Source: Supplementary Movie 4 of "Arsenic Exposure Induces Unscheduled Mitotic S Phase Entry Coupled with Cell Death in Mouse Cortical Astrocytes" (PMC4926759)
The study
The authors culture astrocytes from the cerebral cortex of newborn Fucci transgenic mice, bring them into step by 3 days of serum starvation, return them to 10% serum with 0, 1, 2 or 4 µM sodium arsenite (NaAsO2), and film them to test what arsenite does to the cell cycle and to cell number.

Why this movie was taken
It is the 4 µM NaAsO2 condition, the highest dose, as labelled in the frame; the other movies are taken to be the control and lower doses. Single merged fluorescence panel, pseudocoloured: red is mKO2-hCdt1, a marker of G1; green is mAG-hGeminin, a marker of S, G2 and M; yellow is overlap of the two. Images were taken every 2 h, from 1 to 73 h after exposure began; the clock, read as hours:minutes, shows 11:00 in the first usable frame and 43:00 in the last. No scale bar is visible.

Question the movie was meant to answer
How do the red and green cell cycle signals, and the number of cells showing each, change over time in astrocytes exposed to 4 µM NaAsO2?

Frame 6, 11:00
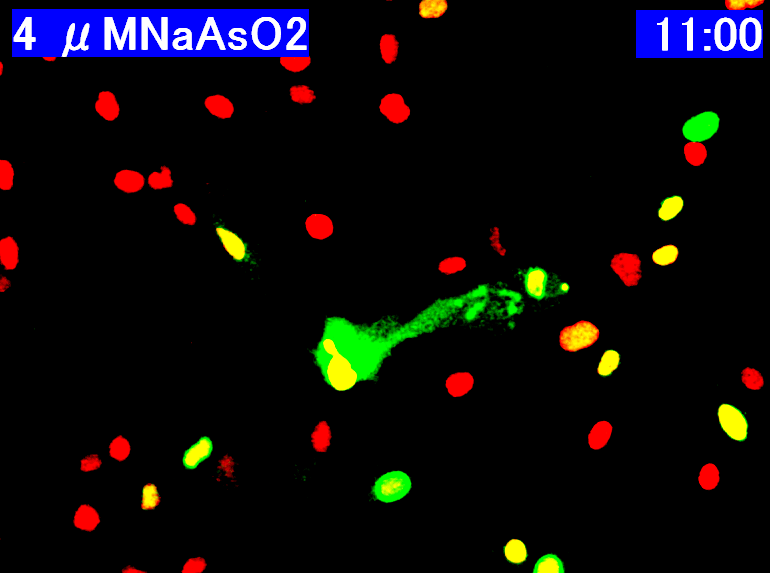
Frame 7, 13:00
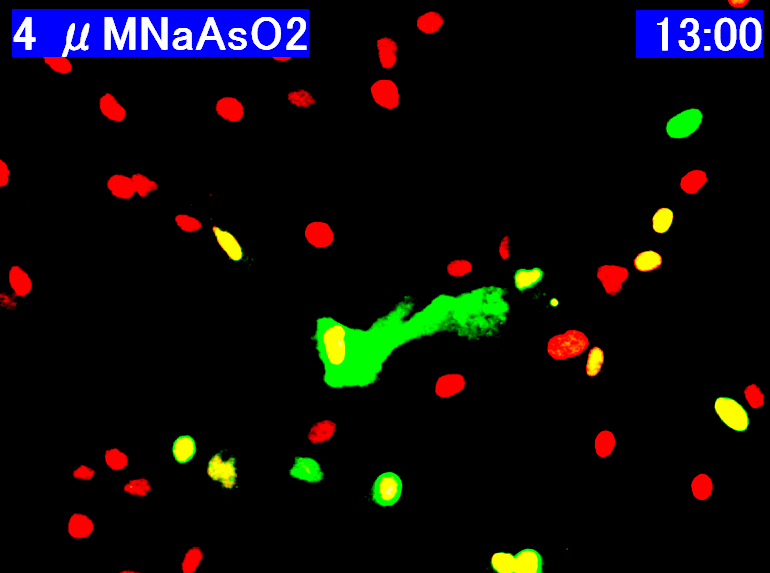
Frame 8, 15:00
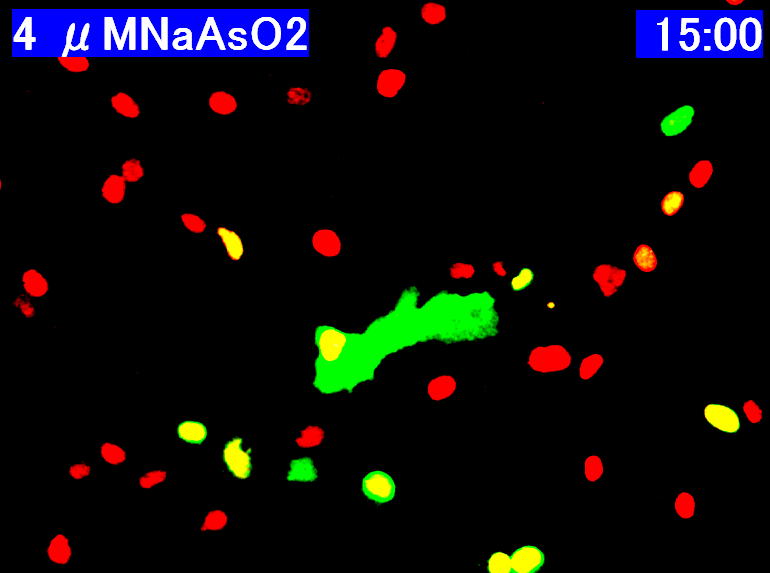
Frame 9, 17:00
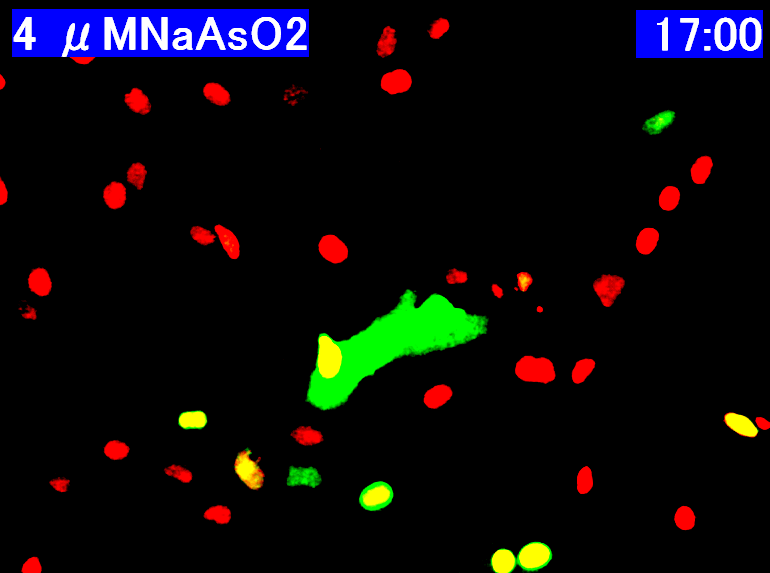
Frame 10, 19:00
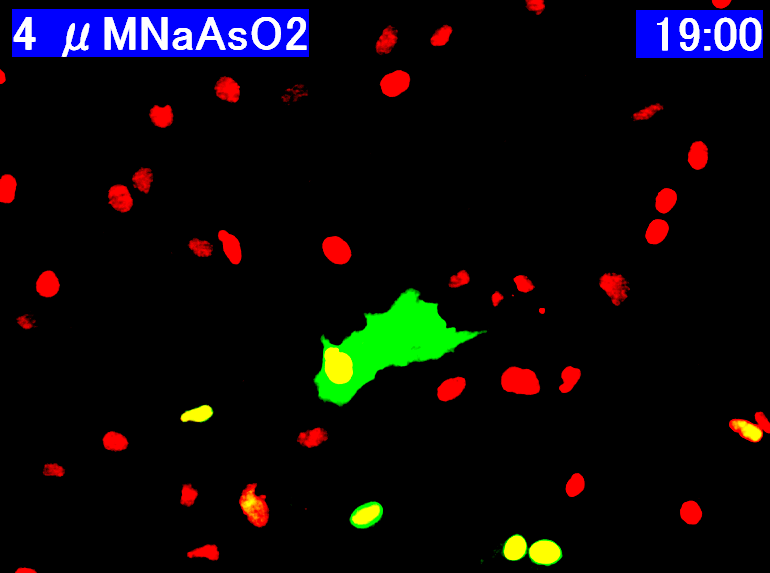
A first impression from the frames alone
A transient Cdt1-plus-geminin state resolves back to Cdt1 alone, the reverse of S entry. Seen: at 11 h about fifteen nuclei carry both probes. By 25 h nearly all show Cdt1 alone, with no visible division. The earlier notes date the geminin gain to about 5 h, before untreated cells entered S. Established: geminin rising at S entry should be followed by Cdt1 loss, and geminin should fall at mitotic exit. Inference: 4 µM arsenite may briefly slow degradation of both probes. When proteolysis or APC/C-Cdh1 recovers, geminin would clear while the cells are still in G1. Alternatives are an aborted G1/S commitment, with geminin gained and APC/C-Cdh1 then reactivated, or a later fall in geminin synthesis. A transient stress-shaped reporter state would also mean that double-positive counts cannot be read as early S phase here.

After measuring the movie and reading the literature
Arsenic briefly lights an S-phase marker, then reverses
In one filmed field of arsenite-treated mouse astrocytes, 11 of the 15 nuclei showing both cell cycle markers at 11 hours could be followed back to the "not yet copying DNA" marker alone with no division seen, which is not what normal entry into DNA copying looks like, although whether they copied DNA was not measured.

Fucci astrocytes leaving quiescence should keep the red Cdt1 probe until S phase, lose it as green geminin rises, and lose green only at mitosis. DNA synthesis, APC/C and proteasome activity were not measured here, so what follows is about reporters, in one field per dose.

In the 4 uM movie no nucleus is double-positive at 1 or 3 h. There are 13 at 5 h, 19 at 7 h, 13 at 11 h, 4 at 21 h and 1 at 25 h, outside the label strip. Including that strip, 15 are double-positive at 11 h; 11 of the 15 become Cdt1-only within unbroken tracks, last green at 11-21 h. Two edge nuclei and one large rounding cell do not; one more depends on a track handover. Looking forward, 10 of 22 tracked nuclei gained geminin and 8 of those lost it again with red remaining. The seven cropped nuclei show no daughter pairs.

Three measurements cut against the simplest version. Only 6 of the 11 keep strong red throughout; 5 are green with little red first. Area halves across green loss in 4 of 12 tracks, so a missed division is not excluded in each. One 1 uM track also reverses at about 60 h, possibly a swap.

The comparison movies still support a real early effect. Control and 1 uM have no double-positive nuclei from 5 to 17 h apart from one faint 1 uM nucleus at 7 h, and 2 uM has three reverting tracks. Four completed normal entries in control and 1 uM end green with red at zero. Bleed-through is unlikely because equally red neighbours lack green, but saturation leaves only on and off times.

I infer, at about 55%, a temporary failure to degrade the geminin probe in G1. Arsenite inhibits a proteasomal deubiquitinase with an inducible rescue factor, and serum return alone transiently inactivates APC/C elsewhere. "Both probes" goes too far: Cdt1 is stable in G1, and red rises in control too. Aborted commitment and real S entry remain possible.

The paper plots the population rise at 7-9 h and fall by 25 h and shows yellow nuclei. It calls this unscheduled S entry, with over 60% of such cells dead by 73 h. It does not describe retained Cdt1 or reversal without division. My tracks cannot test 73 h fate. Seven searches found no arsenite-induced transient double-positive state; the closest opened paper is the APC/C pulse in PMC12488482. I score it a new case of a known kind.

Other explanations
1. Real unscheduled S entry (the authors' reading), about 16%. For: geminin is the S/G2/M probe; 5 of 11 are green with little red at first, as S-phase cells would be. Against: 6 of 11 keep red throughout; no daughters in 7 cropped nuclei.
2. Aborted G1/S commitment, Cdh1 inactivated then reactivated, about 13%. For: accounts for reversal; stress exit is possible until Cdh1 inactivation (abstract only). Against: onset far earlier than control entry and nearly simultaneous; E2F1 mRNA unchanged.
3. Arsenite-driven reporter synthesis, then a fall, about 8%. For: cannot be told from slower degradation here. Against: only 10 of 22 tracked nuclei gain green; red rises similarly in control.
4. Missed mitosis, G2 cells or endocycle, about 5%. For: area halvings in 4 of 12 tracks; green-first nuclei. Against: no daughter pairs seen in the crops.
5. Autofluorescence, bleed-through, gain or focus, about 3%. For: the rounded remnant is bright in all channels. Against: nuclear, cell-specific, dose-graded, red-only neighbours.

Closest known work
Nearest opened paper: PMC12488482 (Nature 2025, opened by passages): a geminin-based APC/C biosensor rises transiently at about 1-6 h after mitogen return to starved cells and recovers before G1/S. Same: serum return, transient geminin probe before S. Left as new here: a strong, arsenite-dose-related version in astrocytes, lasting to 11-21 h, at single-nucleus level.
PMC4926759 (source, opened): same early geminin rise and fall as population data, read as S entry.
PMC8465394 (opened by passages): arsenite inhibits proteasomal Psmd14, AIRAP relieves it; no Fucci.
PMC9855620 (opened by passages; correction PMC10372882 opened): U2OS Fucci cells, 400 uM arsenate for 3 h, fixed; yellow read as the G1/S boundary; no time course.
PMC5983510 and PMC3083515 (abstracts only): stress exit before Cdh1 inactivation; geminin persisting in G1 of pluripotent cells.
Seven searches found no report of an arsenite-induced transient double-positive Fucci state; this is a limited search.

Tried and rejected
Bleed-through and gain change: rejected, red-only neighbours in the same frame.
Control-like S entry for all nuclei: rejected by the ending, but not excluded for the 5 green-first nuclei.
Later true S entry by a once-yellow 2 uM nucleus: not shown. One of a touching pair enters S at 31-33 h but the pair merges at 11 h.
Not possible: amplitude kinetics (saturation) and 73 h fate (tracks broken).
Corrected from my first version: it said 13 nuclei at 11 h; the tracks give 15 once the top strip is included.

